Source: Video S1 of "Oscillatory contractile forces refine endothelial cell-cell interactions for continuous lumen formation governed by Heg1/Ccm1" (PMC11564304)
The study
The authors film the dorsal longitudinal anastomotic vessel (DLAV) of living, anaesthetised zebrafish embryos, where endothelial sprouts connect, and test what the actomyosin cytoskeleton and the genes heg1, krit1 and rasip1 do in cell-cell contacts and lumen formation.

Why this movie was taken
It is part of the basic description of the DLAV, before the mutants; no mutation or treatment is stated. ZO-1-tdTomato (red, a tjp1a knock-in) marks cell junctions; GFP-Podxl1 (green, fli1a promoter) is used as a marker of the apical (luminal) domain in endothelial cells. Single panel, confocal, 40x water objective, 72 frames. Filming starts at 30 hours post-fertilization. The printed clock runs from 00:00 to 242:35, read as minutes:seconds (about 4 h, about 3.4 min per frame). No scale bar is given.

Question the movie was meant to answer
How do the junctions and the apical marker between neighbouring endothelial cells change in position, shape and size over time in the forming DLAV?

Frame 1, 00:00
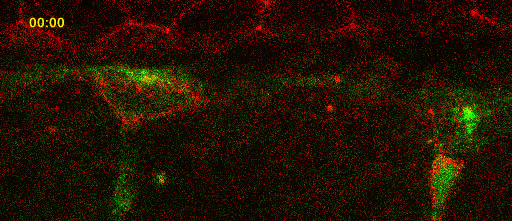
Endothelial cells are building the DLAV, the lengthwise vessel along the dorsal trunk. Intersegmental sprouts climb between the somites, branch at the top and meet their neighbours. In other studies of this vessel, a new contact between two tip cells starts as a junctional spot or patch that opens into a ring, and Podxl1 appears inside only after the ring has opened [PMC11550478]. Other, older apical domains lie between each tip cell and the stalk cell below it. Cells then slide over one another, the rings elongate, and separate luminal pockets connect into one tube. ZO-1 marks the borders of these contacts and Podxl1 the membrane that should face the lumen, so the movie can follow both as cells rearrange.

At 30 hpf the vessel is partly assembled. Above the left sprout, ZO-1 outlines a large triangular contact area, with Podxl1 concentrated along its dorsal side; from its place at the sprout top this is probably a tip-stalk contact, already well beyond a spot. The right sprout has a smaller, narrow ZO-1 outline filled with Podxl1, and a bright Podxl1 patch above it with no clear junctional border, perhaps apical protein still inside a cell. Between the sprouts only faint Podxl1 ending at a ZO-1 spot spans the gap, possibly a young tip-tip contact. No continuous lumen can be inferred yet. The ZO-1 network dorsal to the vessel lacks Podxl1 and is probably skin epithelium, since the knock-in labels other tissues too.

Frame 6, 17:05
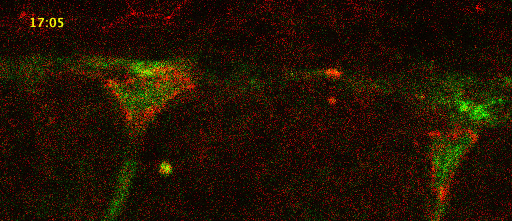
The contacts are being remodelled at three places at once. At the right sprout, the ZO-1 outline extends dorsally and its top edge widens, bringing its Podxl1-filled area closer to the Podxl1 patch above. That patch shifts and becomes branched but still lacks a clear ZO-1 border, so I cannot say whether the two apical domains have joined. Cells sliding over one another, probably driven by actin, could expand the contact this way.

Between the sprouts, the ZO-1 spot brightens and, late in the interval, lengthens along the vessel axis, with faint Podxl1 strands on both sides. This supports a young contact enlarging, though no ring is resolved.

The left contact instead shortens along the vessel as its far corners draw inward, while Podxl1 becomes more evident inside it. That fits apical membrane accumulating as the junction reshapes, but shows no open lumen. The skin network fades in the last frame, so a focal shift may exaggerate the final change.

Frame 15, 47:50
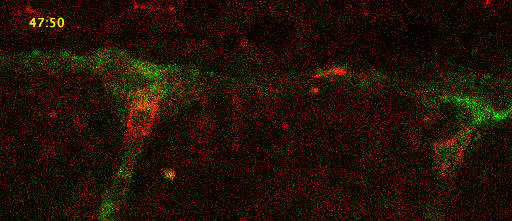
The left sprout-top contact is contracting hard while the young contact between the sprouts lengthens. On the left, most of the change is fast: by about 27 min the broad triangular junction has drawn in to a small, bright ZO-1 ring at the top of the sprout, enclosing about 40% of its starting area, while the brightest ZO-1 roughly doubles. ZO-1 probably becomes concentrated as the perimeter shortens under actomyosin tension; in the study's separate ZO-1/Myl9a movie, a similar contact contracts over about 30 min as Myl9a builds up along its junction. The ring then changes shape and ends narrow, aligned with the sprout. Podxl1 overlaps it at first, then fades inside while persisting in the dorsal branch, which weakens my idea of steady apical accumulation there. Removal of apical membrane or movement out of focus could each explain this.

The right contact shifts rather than simply shrinking. Its ventral end withdraws up the sprout and its internal Podxl1 dims, but from about 31 min its dorsal corner is drawn out into a narrow, ZO-1-edged process that meets the Podxl1 patch above. Cells there are probably trading overlap in the sprout for overlap toward the DLAV. The patch itself draws out into a strand along the vessel, still without a clear ZO-1 border.

Between the sprouts, the ZO-1 spot extends into a short line along the vessel axis, roughly doubling in length, mainly after 27 min. This fits cells increasing their overlap, though an edge-on ring would look similar. No open lumen is resolved.

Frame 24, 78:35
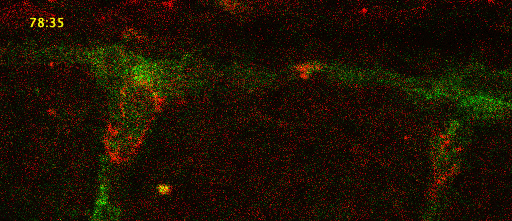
The left contact reverses its contraction and grows down the sprout. By about 61 min the compact ZO-1 ring has stretched ventrally into a narrow band, and from 68 min its two sides separate, leaving a large teardrop outline that recovers most of the area lost. The earlier shrinkage was therefore a transient phase, not steady loss of contact. Cells probably slide along each other first and then widen their shared surface; ZO-1 looks thinner, as expected if it spreads over a longer perimeter. Faint Podxl1 fills the outline, consistent with a broader apical domain, but doesn't prove an open lumen. A contact rotating to face the objective could also contribute.

The right contact lengthens ventrally inside a patchier ZO-1 border. From about 68 min a Podxl1 process runs from the DLAV patch down into its dorsal end, then thins by 79 min to a knob on top of the contact, so any bridge between these apical domains is brief.

Between the sprouts, the junctional line first lengthens toward the left sprout, peaking at about 65–72 min at around half as long again as before, then draws in from its far end and is shorter than it started by 79 min. The separate ZO-1 spot beneath it draws close until the two form one cluster, passing through a hook shape; they may be merging or two parts of a small ring. A Podxl1 strand now links this cluster more clearly to the right side, suggesting the DLAV connection is strengthening.

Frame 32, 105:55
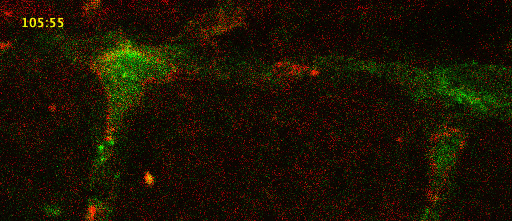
The left contact is now expanding in both directions, and its apical domain is filling in with it. Until about 95 min its ZO-1 borders run further down the sprout as two nearly parallel lines. From about 92 min the dorsal end also spreads along the DLAV, leaving a broad triangle on a tapered stalk by 106 min. Podxl1 fills the space between the borders, strongest dorsally, so apical membrane is probably being delivered or gathered as the cells slide apart at their margins. This makes the earlier Podxl1 loss look temporary, though no open lumen is shown.

Late in the interval the ventral part narrows and its continuous Podxl1 strand breaks into spots, through local retraction or loss of focus. A ZO-1 patch is visible further down the sprout from about 92 min, possibly another contact.

The right contact loses the Podxl1 process that linked it to the DLAV, lengthens ventrally until about 92 min, and then regains a clear dorsal ZO-1 border around its Podxl1, with a dark gap below the DLAV strand. Its apical domain is therefore isolated again. The middle cluster lengthens along the vessel, without a resolved ring.

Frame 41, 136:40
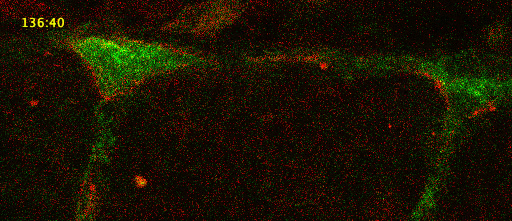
The apical domains are consolidating at the DLAV branch points. At the left contact, ZO-1 withdraws from the ventral stalk by about 116 min and then closes across the bottom of a triangle, which favours true retraction over the loss of focus I suggested earlier. The contact then stretches both ways along the DLAV while Podxl1 fills it brightly, so cells are probably trading overlap along the sprout for overlap along the new vessel.

On the right, the contact reaches the DLAV Podxl1 domain by about 123 min. The ZO-1 border between them is then lost, and from about 126–130 min ZO-1 lines both corners of the junction, with Podxl1 running from sprout into DLAV. This suggests the two apical domains have merged, though overlap in depth is possible.

Between the sprouts, the middle cluster lengthens into a thin ZO-1 line whose near end approaches the left triangle's tip. The contacts have not joined, and no open lumen is demonstrated.

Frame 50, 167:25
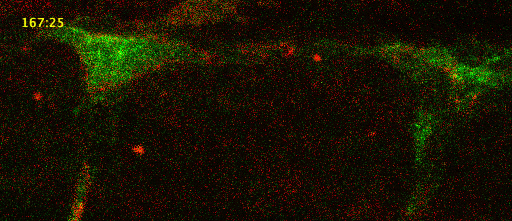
The DLAV branch points are separating from the apical material in the sprouts below them. On the right, from about 147 to 157 min the ZO-1 borders draw together beneath the branch point into a small triangle around Podxl1, while the Podxl1 strand in the sprout thins at its top and is cut off. The apparent merger I described earlier was therefore either transient or overlap in depth. The left contact keeps its Podxl1-filled triangle, but its pointed ventral end broadens into a rounded ZO-1 border, and the Podxl1 below fades, isolating a narrow ZO-1 band further down the sprout. Cells probably shorten their overlap along the sprouts and hold apical membrane in local pockets, though drift out of focus could exaggerate the gaps.

Along the DLAV, ZO-1 from the right contact reaches toward the middle one by about 150–157 min, and the middle line lies closer to the left tip. A ZO-1 spot separates from that line, so the earlier merging was not lasting. The contacts remain unjoined.

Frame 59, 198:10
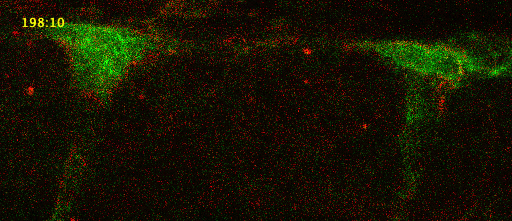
The left contact is pushing its apical domain back into the sprout, reversing the withdrawal I described earlier. From about 178 to 191 min its ventral end lengthens into a blunt, Podxl1-filled tongue rimmed by ZO-1, while the Podxl1 arm along the DLAV shortens. Cells are probably again trading overlap along one vessel for the other. The separate ZO-1 band below extends upward, narrowing the gap, but they haven't joined. The tip looks blurred in the last frame, probably a focus shift.

On the right, a new apical pocket forms directly above the sprout. Podxl1 first spreads faintly between ZO-1 borders there (about 171–178 min), next to the older DLAV domain, and fills a bright, lens-shaped contact by about 184 min. By 195 min a ZO-1 border crosses the DLAV at the far end of the lens, so this is probably a distinct contact, not spread of the older domain. Its near tip advances toward the middle contact, whose far end creeps back toward the ZO-1 spot it had left. The small ZO-1 triangle beneath the branch point narrows to a loop, then to a line continuous with the new far border, probably as that contact shrinks. Podxl1 in the sprout spreads into a longer, fainter strand reaching the branch point, so its earlier separation wasn't lasting. Reconnection is plausible, but an open lumen remains unproven.

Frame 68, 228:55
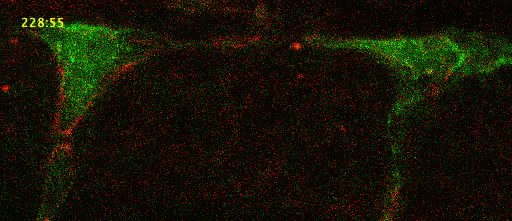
The left contact keeps expanding into its sprout until its junction meets the one below. Its Podxl1-filled tongue advances ventrally through the interval, while the lower ZO-1 band stays nearly in place, so the gap closes mainly from above. By 225–229 min, the two ZO-1 outlines touch or nearly touch in an hourglass, with ZO-1 still between their Podxl1-containing areas. The cells have probably brought two contacts together without yet merging their apical domains.

Along the DLAV, the middle line is being drawn toward the left contact. ZO-1 from the left contact stretches toward it, leaving only a faint gap, but the line's far end pulls away from the ZO-1 spot, so by 229 min the space between them is about as long as the line itself. Contraction of the line, or a pull from the left, could each do this. The right contact's Podxl1-filled tip meanwhile advances until it nearly touches the spot. The right domain is thus closing on the spot but not on the line.

At the right branch point, the ZO-1 remnant shortens to a patch while the Podxl1 strand bends toward it, keeping reconnection plausible. Lower in the right sprout, another ZO-1-edged segment comes into view. No open lumen is demonstrated.

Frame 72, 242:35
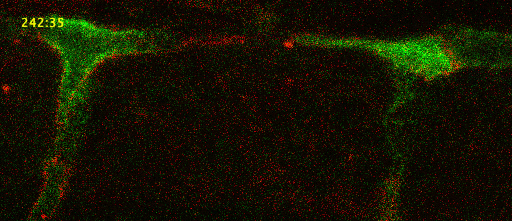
The cells are again shifting overlap at the left contact, narrowing it at the branch point while lengthening it along both vessels, and its apical membrane moves to the edges. From about 232 to 236 min the broad tongue slims, and Podxl1 extends along the DLAV until its ZO-1 border runs almost continuously into the middle line. From 236 min Podxl1 is brightest along the dorsal and ventral margins of the branch point and DLAV arm, with a core at roughly half that level, where it had been filled before. Two apical membranes parting around a lumen would look like this; a change of focal depth could too, so it is a hint, not proof. In the sprout, Podxl1 reaches down to the lower contact, whose dorsal end moves ventrally but keeps a ZO-1 border, so the apical domains are adjacent without clear fusion.

On the right, Podxl1 concentrates in a compact DLAV domain, and ZO-1 becomes clearer around its far and ventral edges. The ZO-1 remnant below seems to join this rim by about 236 min. Podxl1 in the sprout stays thin and faint, so reconnection looks less likely than I suggested.

The right Podxl1 tip now reaches the ZO-1 spot, but the space between the spot and the middle line has widened further, so the movie ends with the middle line linked to the left and the spot to the right, not with a demonstrated continuous lumen.

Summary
Endothelial cells build the DLAV by joining neighbouring sprouts and rearranging their contacts. In other studies, tip-cell contacts open from patches into rings, Podxl1 appears inside once the ring has opened [PMC11550478], and the luminal pockets connect. Here ZO-1 outlines contacts and Podxl1 reports apical domains, and both are remodelled back and forth. The left contact, probably tip-stalk, begins as a broad triangle, contracts to a ZO-1 ring with about 40% of its area by 27 min, then regrows and becomes a Podxl1-filled triangle by 137 min. From about 178 min it pushes ventrally, abutting a lower contact at 225–229 min, and ends as a slender three-way domain with Podxl1 brightest at its margins. The right contact meets the DLAV Podxl1 at 31–44 and 68–75 min, parts from it, appears to merge at 126–130 min and separates again by 157 min. A new pocket then forms above that sprout from about 171 min, fills and extends toward the middle. The middle contact, probably between tip cells, grows with setbacks from a ZO-1 spot to a thin line; late on, the line shifts toward the left contact and away from the spot that the right domain reaches.

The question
The movie answers this partly. Junctions elongate, contract, change orientation and approach one another, while Podxl1 shifts from patchy signal to broad domains largely bordered by ZO-1. The left contact shows this best: triangle (00:00), ring (27–48 min), filled triangle (136:40), tongue (191 min) and narrow three-way domain (242:35). The middle shows a spot becoming a line (00:00–136:40), and the right pocket's Podxl1 reaches the ZO-1 spot beside it (242:35), while the gap between spot and line widens. Growth is therefore neither steady nor one-way. Fusion, lumen opening and individual cell movements are not resolved: cell bodies and blood flow are unlabelled, focus varies, and there is no scale bar.

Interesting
First, the left contact contracts within half an hour and recovers most of its area by about 75 min, with Podxl1 fading and returning. Actomyosin tension might reversibly shrink contacts while apical protein is internalised and redelivered. In the study's separate ZO-1/Myl9a movie, a similar contact shrinks over about 30 min as Myl9a builds up along it, which supports the tension part. I am confident of the shape change, less so of the cause here. Volumetric imaging with myosin and endosome reporters, plus acute myosin inhibition, would test it.

Second, the middle ZO-1 line lengthens with little Podxl1 for about four hours, although tip-cell patches take about 30 min on average to open into rings in other work [PMC11550478]. Either this contact is held closed, perhaps by repeated contraction, or a thin ring is seen edge-on. Confidence is moderate, since weak Podxl1 could be missed. Mosaic cell labelling, VE-cadherin and a more sensitive apical reporter would help.

Third, from about 170 min the right DLAV pocket brightens as Podxl1 in the sprout slowly fades. Apical membrane may move from sprout to DLAV, or the sprout may leave focus or locally collapse. Confidence is low. Photoconverting tagged Podxl1 in the sprout would test transfer. Injected vascular dye would show whether the lumens connect, and whether the hollow Podxl1 pattern at the left contact after 236 min is an open lumen.

